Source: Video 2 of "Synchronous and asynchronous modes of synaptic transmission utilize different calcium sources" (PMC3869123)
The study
The authors combine paired patch clamp recording and live calcium imaging at the neuromuscular synapse of zebrafish larvae (72-96 h post-fertilization) to ask where the calcium for synchronous and asynchronous transmitter release comes from.

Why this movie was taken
It shows a caudal primary (CaP) motor neuron in a wild-type fish treated with ω-conotoxin GVIA, used here to block presynaptic P/Q-type calcium channels; Video 1 is the untreated control. The neuron was filled through the patch pipette with the calcium indicator Fluo-5F (shown in grey, brighter when calcium rises) and 0.5 mM EGTA, and stimulated at 100 Hz; a dot marks the stimulation. Single panel, one spinning-disc confocal plane. With the 40× objective the plane usually includes soma, axon initial segment, axon with its major branch point, and a field of synaptic boutons; none is labelled in the frames. Acquisition was every 33 ms; the printed clock runs from 0.299 to 33.167 s. Printed scale bar 10 µm.

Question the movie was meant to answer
When P/Q channels are blocked, does calcium change during stimulation, and where and when in the neuron?

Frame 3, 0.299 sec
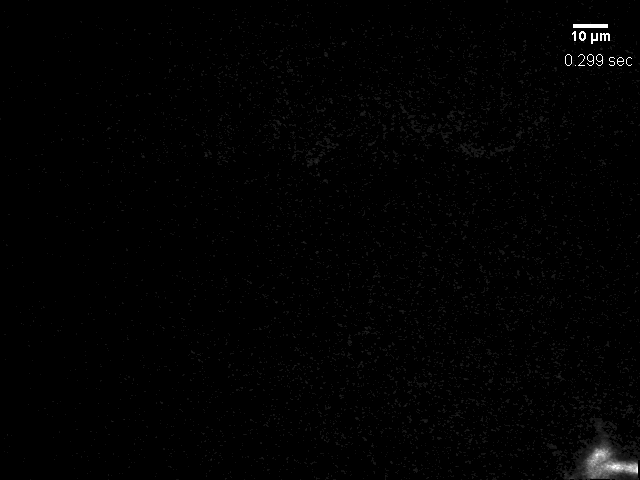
The CaP motor neuron is at rest, with low cytosolic calcium throughout the part of the cell in this plane. Its soma sits in the spinal cord and sends one axon out to ventral muscle, where it branches into many boutons. Normally each action potential spreads from the initial segment into these boutons and opens P/Q-type channels beside docked vesicles. The brief, local calcium entry triggers synchronous acetylcholine release; during long trains, residual calcium is thought to help drive the delayed, asynchronous release.

Here ω-conotoxin GVIA should have closed off the P/Q route, so any rise during 100 Hz firing must come through another channel, from internal stores, or through incomplete block. Where it starts, and whether it arrives promptly or late, will help separate these.

No stimulation dot is present. The only strong Fluo-5F signal is a compact body with a straight bright process at the field's edge, probably the soma with the dye-filled pipette; its brightness may reflect concentrated dye rather than high calcium. The axon and boutons cannot be told from background, apart from faint patches far from that body that could be terminals. Fluo-5F binds calcium weakly, so darkness fits resting calcium and does not mean the processes are unfilled.

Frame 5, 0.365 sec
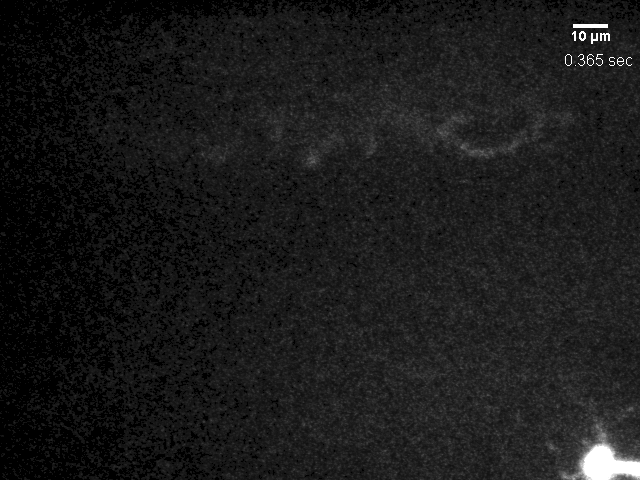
The CaP neuron is probably still at rest: no stimulation dot has appeared, and this brightening is not good evidence of calcium entry. The soma and its attached process brighten, but so does tissue with no visible neurites, all within 66 ms. A neuron confines its indicator within its membrane, so calcium entering it could not raise the whole field; fuller illumination or exposure is the likelier cause.

This corrects the first note: the darkness at 0.299 s probably reflected weak light as well as low calcium, so this frame is the better resting baseline. The soma now saturates, which would hide any modest calcium rise there. A thin process leaves it, perhaps the proximal axon or a dendrite. Far from the soma, a curved strand and several small patches now stand out. They could be axon branches and boutons holding dye at resting calcium, though autofluorescent tissue is possible; a response to the 100 Hz train would help decide.

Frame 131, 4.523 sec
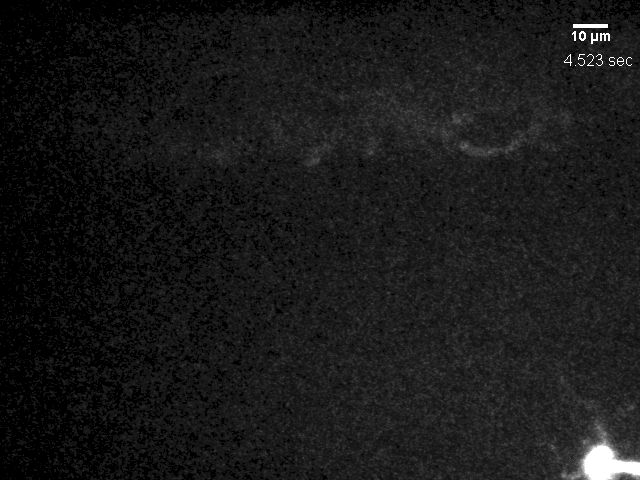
The CaP neuron stays at rest for these four seconds: no stimulation dot is seen, and neither the distal strand and patches nor the thin process beside the soma brighten beyond frame-to-frame noise. The strand and patches look, if anything, slightly fainter at the end, within that flicker or from mild bleaching or a small focus drift. This steadiness supports reading the earlier field-wide jump as illumination, because the new level has simply held.

The neuron is therefore probably not firing sustained bursts on its own, and its calcium pumps and buffers, including the added EGTA, are holding resting calcium low. Fluo-5F's weak binding would miss small changes, and the saturated soma remains unreadable. This quiet says nothing yet about the P/Q block, since closed channels and unused channels look alike without spikes. It does give a stable baseline for the 100 Hz train.

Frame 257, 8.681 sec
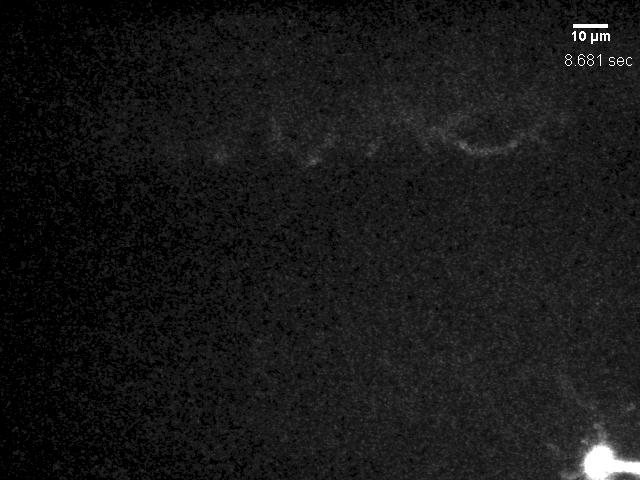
The CaP neuron remains at rest for another four seconds: no stimulation dot appears in the sampled frames, and neither the thin process beside the soma nor the distal strand and patches show a sustained rise in Fluo-5F signal. Some distal patches look sharper at the end, but they waver from frame to frame without a steady trend or any spread along the strand, so small movements through the thin confocal plane are more likely than calcium entry.

A very slow fading continues, by about 4% over these four seconds, in the strand and in tissue with no visible neurites alike. Mild bleaching or a dimming lamp is therefore likelier than falling calcium, and it is too slow to imitate a response. Calcium extrusion is probably still balancing any resting leak, and there is no sign of slow calcium loading in the visible processes after toxin treatment and dialysis from the pipette. The saturated soma could still hide a change. Whether calcium can rise with P/Q channels blocked remains untested until the neuron is driven at 100 Hz.

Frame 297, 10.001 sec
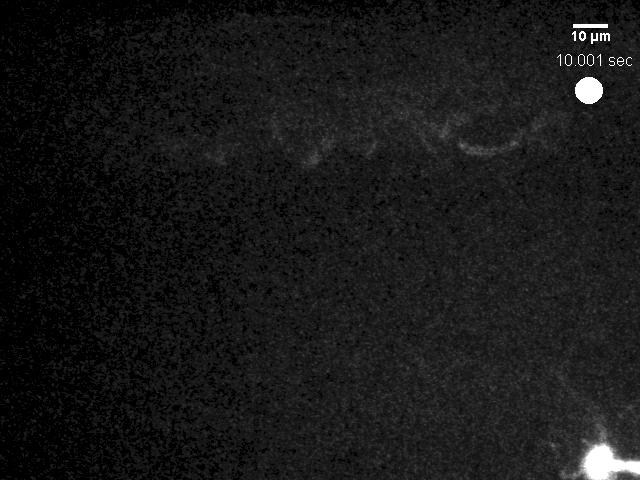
The CaP neuron now enters its 100 Hz test: the stimulation dot is present at 10.001 s and was still absent about 66 ms earlier, but no calcium response is visible yet. The thin process beside the soma, the curved distal strand and the patches remain within their earlier flicker, with slightly crisper strand edges that fit small focus changes better than calcium entry. The saturated soma is still unreadable.

One stimulus arrives every 10 ms, or about three per acquired frame, so at most about seven could have been delivered. The spikes themselves cannot be seen here. If they are reaching the boutons, closed P/Q channels would probably remove the prompt entry expected there, but low-affinity Fluo-5F and EGTA could also hide a small early rise. This frame therefore cannot yet show that the block works. A slower source would need accumulated spikes to appear, so the following seconds of the train are the real test.

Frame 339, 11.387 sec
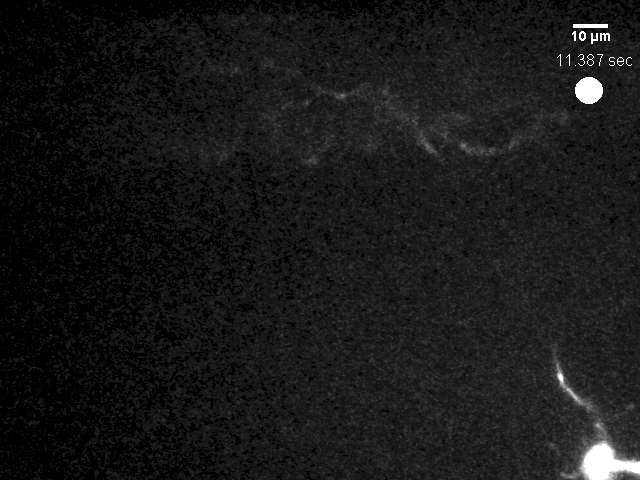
The CaP neuron's proximal axon, probably at or near the initial segment, loads with calcium from the start of the 100 Hz train. Fluo-5F exceeds its resting flicker there within about 0.1 s, first near the soma, and over about a second the rise spreads outward to the end of a segment reaching roughly 35 µm from the soma's centre. Its most intense spot, about 25 µm out, passes half of its present level by about 10.6 s and is now near saturation. Spikes may be opening toxin-resistant channels there, or calcium may enter with sodium, which in rat cortical axons carries much of the initial-segment calcium signal (PMC7380941). Stored calcium could add to it.

The distal axon also begins to load, weakly. A stretch about 100 µm from the soma and a node about 30 µm beyond it start a slow, smooth climb about 0.3 s into the train, and their signal has roughly doubled by now. Nodes farther out follow faintly from about 10.7 s. These sites are too far from the proximal axon to be fed by diffusion and rise without a front, so a little local entry per spike is likely, through spared or incompletely blocked channels. The curved strand and diffuse patches stay flat, which makes a focus change unlikely. No terminal swelling shows a prompt response.

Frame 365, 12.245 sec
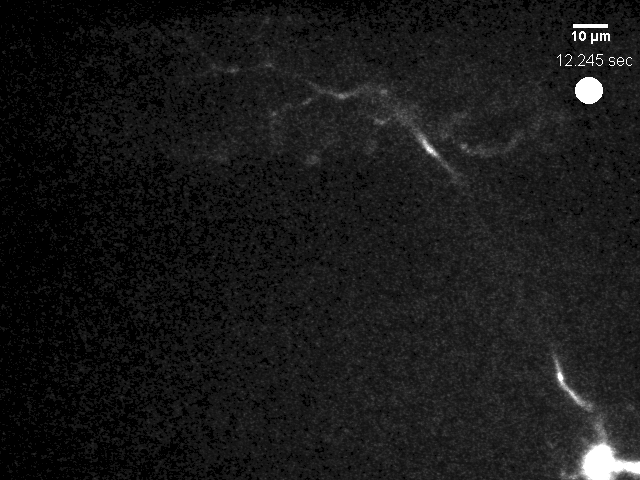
The CaP neuron's distal axon now turns its slow loading into a steep one, roughly 100 µm from the soma and just before the axon divides, probably at the major branch point. Fluo-5F there has crept up since early in the train, but it accelerates after about 11.9 s and is climbing fastest now. The lit length extends several micrometres back toward the soma. Nodes and finer branches beyond it keep their slow, shallow climb, and the curved strand and patches stay flat.

The proximal segment has reached a plateau. The roughly 50 µm of axon between the two sites, probably out of focus, brightens faintly between about 11.5 and 12.3 s, its near end first. A front leaving the proximal segment and crossing this stretch would have moved at about 60 µm/s, far too fast for diffusion. A regenerative wave arriving at the branch point is therefore plausible, relayed by stores or by channels. The early local creep also leaves room for a second source that built up in place until it ignited; the faint stretch cannot decide between them. Strong axonal calcium with little in the endings fits a P/Q block that spares another route, but does not prove it.

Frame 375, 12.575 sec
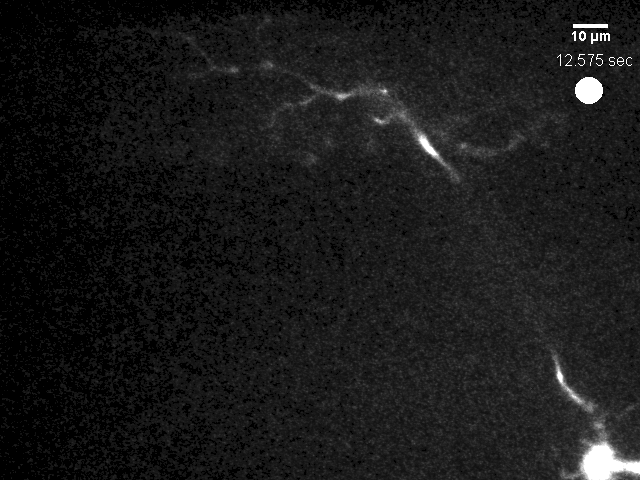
The CaP neuron's steep calcium rise now moves outward from the presumed branch point. Over 0.33 s of further 100 Hz drive, about 33 more stimuli if none fail, the distal core climbs to near saturation and its brightest length roughly doubles, from about 3-4 to 7 µm. A short side twig and a small swelling about 15-20 µm beyond the core brighten sharply in the same interval, and the node farther on begins to steepen. Buffered calcium could diffuse only a few micrometres in this time, so growth of the core needs no wave, but the rise beyond it does need local entry or a regenerative relay.

The proximal segment holds its plateau while the axon between stays faint, as a deeper, out-of-focus stretch would. That dimness does not show that the two bright sites are independent. The farther nodes and branches still climb slowly and are ahead of the steep rise. The curved strand and diffuse bouton-like patches only flicker, and no terminal swelling is strongly loaded yet.

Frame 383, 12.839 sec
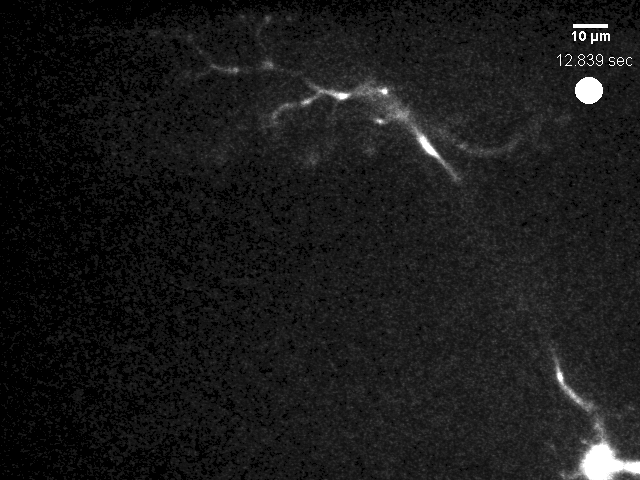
The CaP neuron's steep calcium rise now passes into the arbor, reaching the branch node roughly 30 µm beyond the branch-point core. During about 26 further stimuli Fluo-5F climbs fastest at the node near 12.77 s and in the finer branch about 9 µm farther on near 12.84 s, so the rise advances in order along the axon. From the core to this node it has taken about half a second. That is about 40-60 µm/s, too fast for diffusion of buffered calcium and thousands of times slower than the spikes. A regenerative relay fits this best, by release from stores or by channels that open as calcium builds; staggered local entry could still imitate it.

The node did not start from rest: its slow climb through the train had already raised it, and a primed stretch of axon could make the relay easier. Sites farther out still show only that slow climb. The proximal segment holds steady, and neither the curved strand nor the diffuse bouton-like patches show a sustained rise. Loading of identified boutons remains unproven.

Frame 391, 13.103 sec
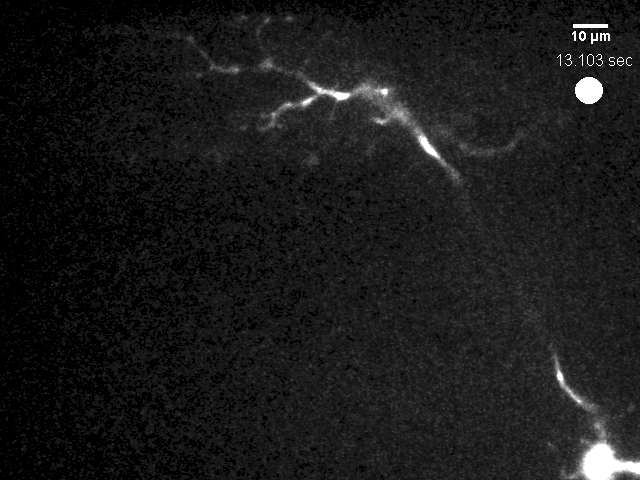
The CaP neuron's calcium front continues outward through the arbor as the 100 Hz train continues. The branch node climbs to near saturation and its core lengthens. The finer branch leaving it brightens toward its forked tip, and the link to the next outlying branch fills in steadily behind the front, which now lies roughly 50 µm beyond the branch-point core. The outlying node, just ahead of it, is still on its slow climb.

Across the train, steep loading has reached the proximal axon first, then the branch point, the node and now this link. In the well-focused arbor its half-rise times increase smoothly with distance at about 40 µm/s, which is hard to explain by unrelated sources and too fast for diffusion. A propagating rise is therefore the best reading, relayed perhaps by stores or by spike-opened channels; the movie does not report which. Whether it crossed the dim axon from the proximal segment or began at the branch point stays open.

The proximal segment and branch-point core hold high. Neither the curved strand nor the bouton-like patches show sustained loading.

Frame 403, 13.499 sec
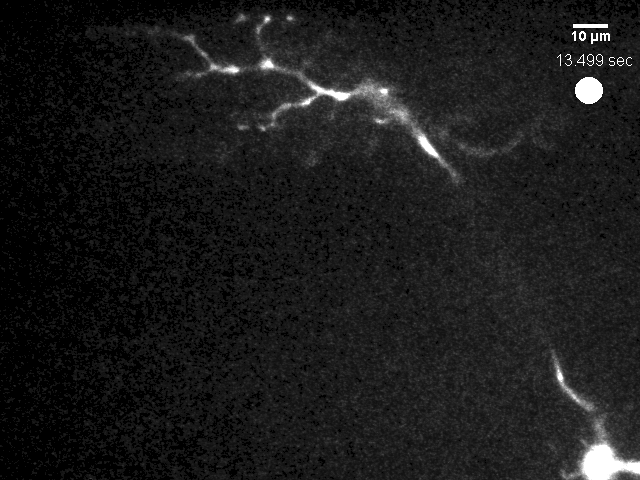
The CaP neuron's calcium front now sweeps the outer arbor, probably including its first boutons. The outlying node, on a slow climb until now, jumps to near saturation about 20-25 µm beyond the branch node, some 0.5 s after it. The small round swellings at the forked tip of the finer branch rise fastest at about 13.1-13.2 s, and those on the upward twig at about 13.4-13.5 s, after the branches that lead to them. They have the shape expected of boutons, so calcium appears to enter these endings from the parent branch. The front covers about 45 µm in this interval, so it travels near 100 µm/s here, faster than before, perhaps because the outer axon was already primed or is thinner.

These swellings showed no prompt response when the train began, and only a faint creep over the following seconds. Their main load arrives more than three seconds late, as expected if P/Q channels are largely blocked and another source supplies it. A relay by stores is plausible; spared channels opening in sequence remain possible. The proximal segment stays on its plateau. The curved strand and diffuse patches still only flicker.

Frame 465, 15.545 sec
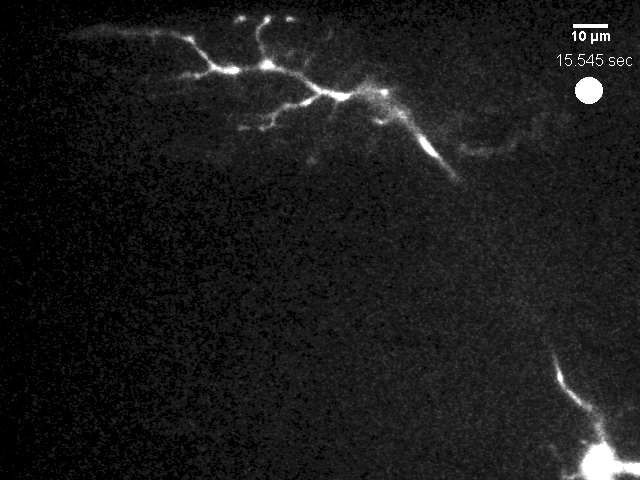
The CaP neuron completes the outward spread of calcium within the first half second and then shifts to holding the load. The front runs along the farthest branch, about 30 µm, between roughly 13.5 and 13.9 s, at about the 100 µm/s it had in the outer arbor; this last advance is too fast for diffusion. The visible end of that branch then stays put. About 200 further stimuli, if none fail, leave the branch-point core and the branch node near display saturation, which could hide change there.

The terminal swellings peak at about 14.0-14.5 s. By the end they have already lost some 10-20% of their rise, although they remain brighter than when the front arrived. The proximal segment, in contrast, stays within a few percent of its plateau. Supply and clearance are therefore balanced near the soma, while the thinnest endings begin to clear slightly more than they gain. Those endings have much pump-bearing membrane for their volume, and spike failure, channel inactivation or emptying stores could also tip the balance. The curved strand and diffuse patches show no sustained rise.

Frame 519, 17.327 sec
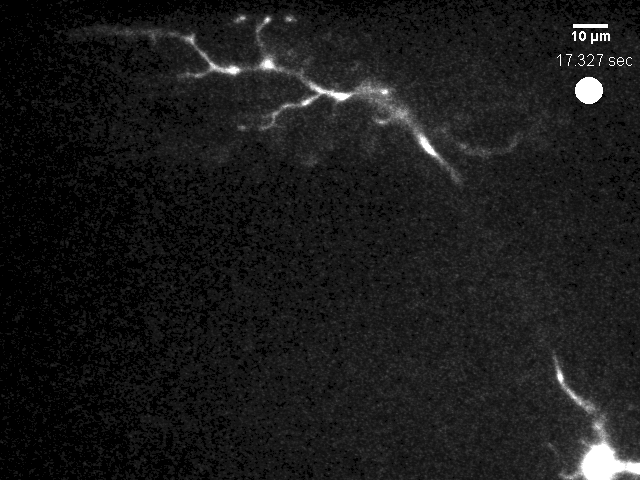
The CaP neuron's arbor now loses calcium although the 100 Hz train continues, while its proximal axon does not. Over about 1.8 s the fine branches and terminal swellings give up roughly a further 15-20% of their peak rise, and the thin axon just on the soma side of the branch-point core fades similarly. The proximal segment holds within a few percent of its plateau. The branch-point core, branch node and outlying node barely change, but they are near display saturation, which hides modest losses.

Clearance therefore exceeds supply in the thin distal processes first. Sustained proximal calcium suggests that the neuron is still being driven near the soma, so spikes failing to invade the arbor, local channel inactivation or depletion of distal stores are the likelier causes; spikes are not visible here. A high surface-to-volume ratio would also speed extrusion in fine branches. Bleaching is far too slow to explain the loss. Outward spread has stopped, and the branches remain lit, so some supply still offsets pumping and EGTA. The curved strand wavers without brightening, which does not suggest late calcium entry.

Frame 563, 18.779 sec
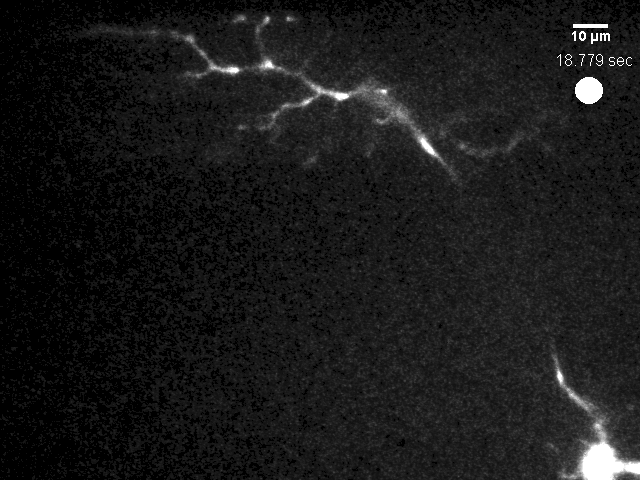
The CaP neuron's arbor continues to lose calcium while still being driven at 100 Hz. Across roughly 145 further stimuli, if none fail, the fine branches, the outlying node and most of the terminal swellings fade by roughly another 10-20% of their peak rise, so many thin processes now hold only about half to two-thirds of it. The branch-point core and branch node stay near saturation, which could hide loss there. The proximal segment changes little.

The rise travelled outward in sequence, but this decline shows no moving front and affects the thin arbor broadly together. That fits a supply weakening in many distal places at once, through channel inactivation, failure of spikes to invade the branches or store depletion, better than a retreating wave. The steady proximal calcium argues against a simple loss of firing at the soma. Bleaching is too slow to account for the loss, though a small focus drift could contribute. How fast calcium clears once stimulation ends will show how much is still being supplied. The curved strand and diffuse patches still waver without sustained loading.

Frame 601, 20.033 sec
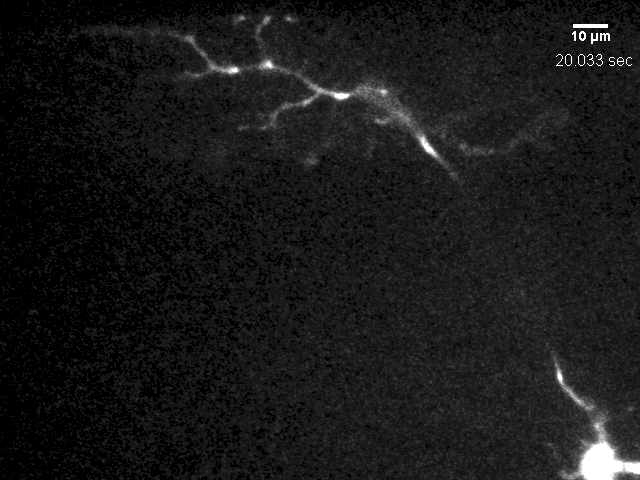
The CaP neuron has now been released from its 100 Hz drive, but its axonal calcium stays high. The stimulation dot is present at 19.835 s and gone by 20.033 s, ending a train of about 10 s, or roughly 1,000 stimuli. In the first 0.2 s or less without drive, Fluo-5F shows no abrupt drop: the branch-point core, both outer nodes and their fine branches, and the proximal segment all remain lit, with at most the slight fading already under way.

A low-affinity indicator should release calcium within milliseconds, so the dye is unlikely to be holding the signal up. More probably the axon carries a large accumulated load, partly on EGTA and native buffers, that pumps clear slowly, or stores keep releasing after spikes stop. So short a wait cannot separate these, or exclude continued firing. The coming seconds will show whether calcium clears everywhere together or lingers at the sites that loaded most. The curved strand still only wavers.

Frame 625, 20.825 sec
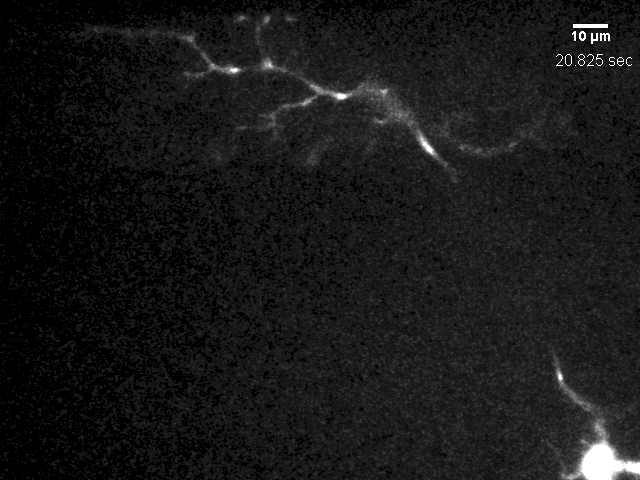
The CaP neuron's axonal calcium begins to fall faster once the train ends, most clearly in the proximal axon. That segment had held its plateau throughout the drive, but within 0.8-0.9 s of the last stimulus it loses about a quarter of its rise at the hot spot and nearly half nearer the soma. Many of the arbor's thin branches, and the upward terminal swelling, now fade about twice as fast as they did late in the train. The branch-point core and branch node dim less, partly because saturation hides some of their loss.

This break in slope shows that activity was still supplying calcium up to the end of the train, especially near the soma, where spikes start. The fall is nonetheless slow for a low-affinity indicator: most of the load remains at the large sites. Saturated buffers and pumps, or continued release from stores or mitochondria, could sustain it. No clearing front crosses the arbor, so removal is probably local. Such lingering calcium could support asynchronous release, but release is not measured here.

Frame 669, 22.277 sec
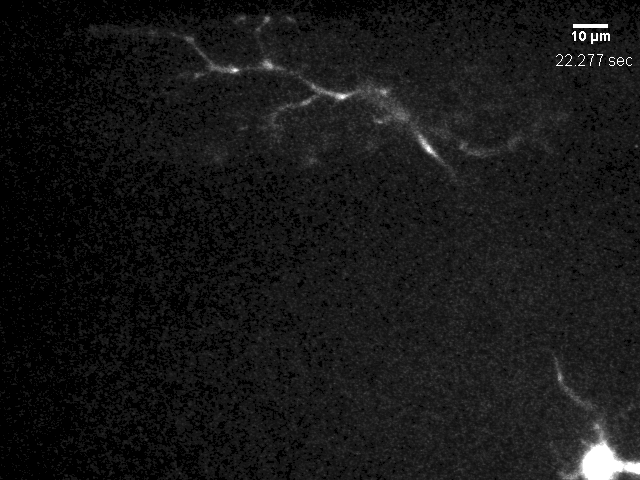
The CaP neuron clears calcium across the whole visible axon, but at different rates. By about 2.2-2.4 s after the last stimulus the proximal hot spot has lost about two-thirds of its rise, making it the fastest of the large sites. The branch node and branch-point core still hold about two-thirds or more of theirs, though the core has narrowed and eased from saturation and remains the brightest axonal site. The fine branches and terminal swellings, already partly cleared during the train, lose less per second than in the first second after it.

With no retreating front, local extrusion by membrane pumps and exchangers, along with store uptake, probably does most of the work. The proximal axon may also pass calcium to the soma and its neighbouring cytoplasm, or simply extrude faster. The slower distal fall is expected if EGTA and native buffers are unloading, or stores or mitochondria are still leaking calcium there. The curved strand keeps its brightness while the neuron dims, which makes bleaching or a field-wide change unlikely and fits its lack of response to the train.

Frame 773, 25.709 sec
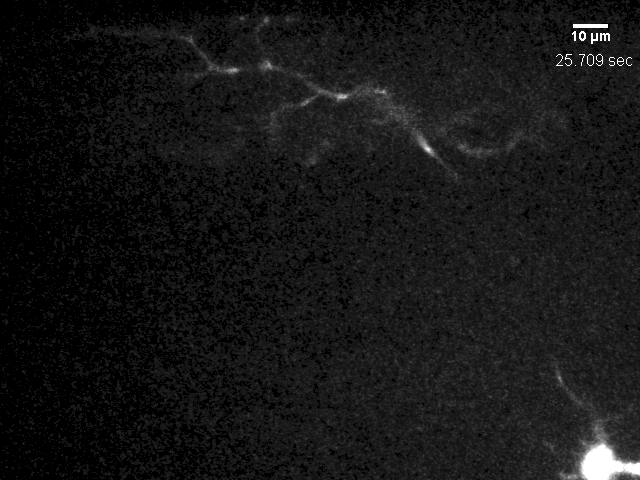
The CaP neuron keeps clearing calcium gradually for another 3.4 s, but almost 6 s after the last stimulus its arbor is still visibly loaded. Fluo-5F fades at the branch-point core, both outer nodes and the forked finer branch, with no clearing front. The proximal segment, which lost most of its load in the first two seconds, declines more slowly now to a thin, faint line at less than a fifth of its rise, and close to baseline nearest the soma. Extrusion may be stronger there, or calcium may diffuse into the large soma.

The branch-point core shrinks to about half of its rise but remains the brightest axonal site. Several seconds of diffusion should have flattened a steep local peak, so stores or mitochondria may still be leaking calcium there. A thicker or better-focused stretch of axon would also look brighter without holding more calcium per volume. No second rise appears, so continued strong firing is unlikely. The curved strand fades by only a few percent, supporting true calcium clearance over bleaching.

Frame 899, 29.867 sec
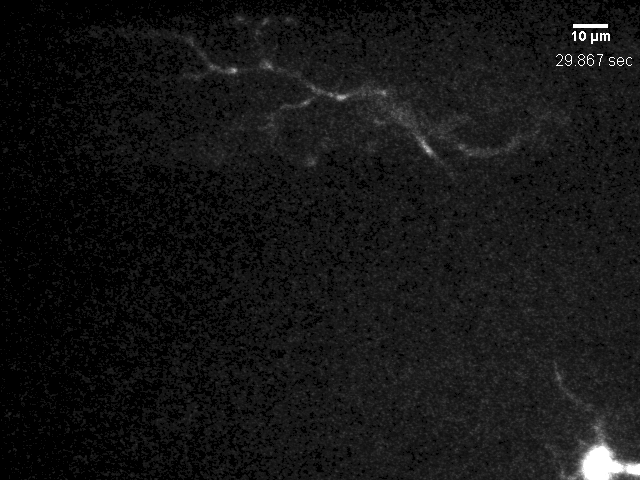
The CaP neuron's calcium is now in a slow tail of recovery. About 10 s after the last stimulus, roughly as long as the train itself, the arbor is still brighter than before stimulation. Over these four seconds Fluo-5F fades slightly at the branch node, the outlying node and the forked finer branch. The branch-point core dims more clearly and now stands out less from the axon around it. The proximal segment is faint and changes little, so it has probably almost recovered.

The core's fading weakens the earlier suggestion of a persistent calcium leak there; slow extrusion, helped by diffusion into neighbouring axon, could explain it. Near resting calcium, pumps run slowly while EGTA and native buffers keep giving calcium back, and mitochondria may also be returning some. Dye still arriving from the pipette could raise the apparent baseline, though the steady pre-train signal argues against much of this. The curved strand stays constant, so it may be autofluorescent tissue or another structure not loaded by the train.

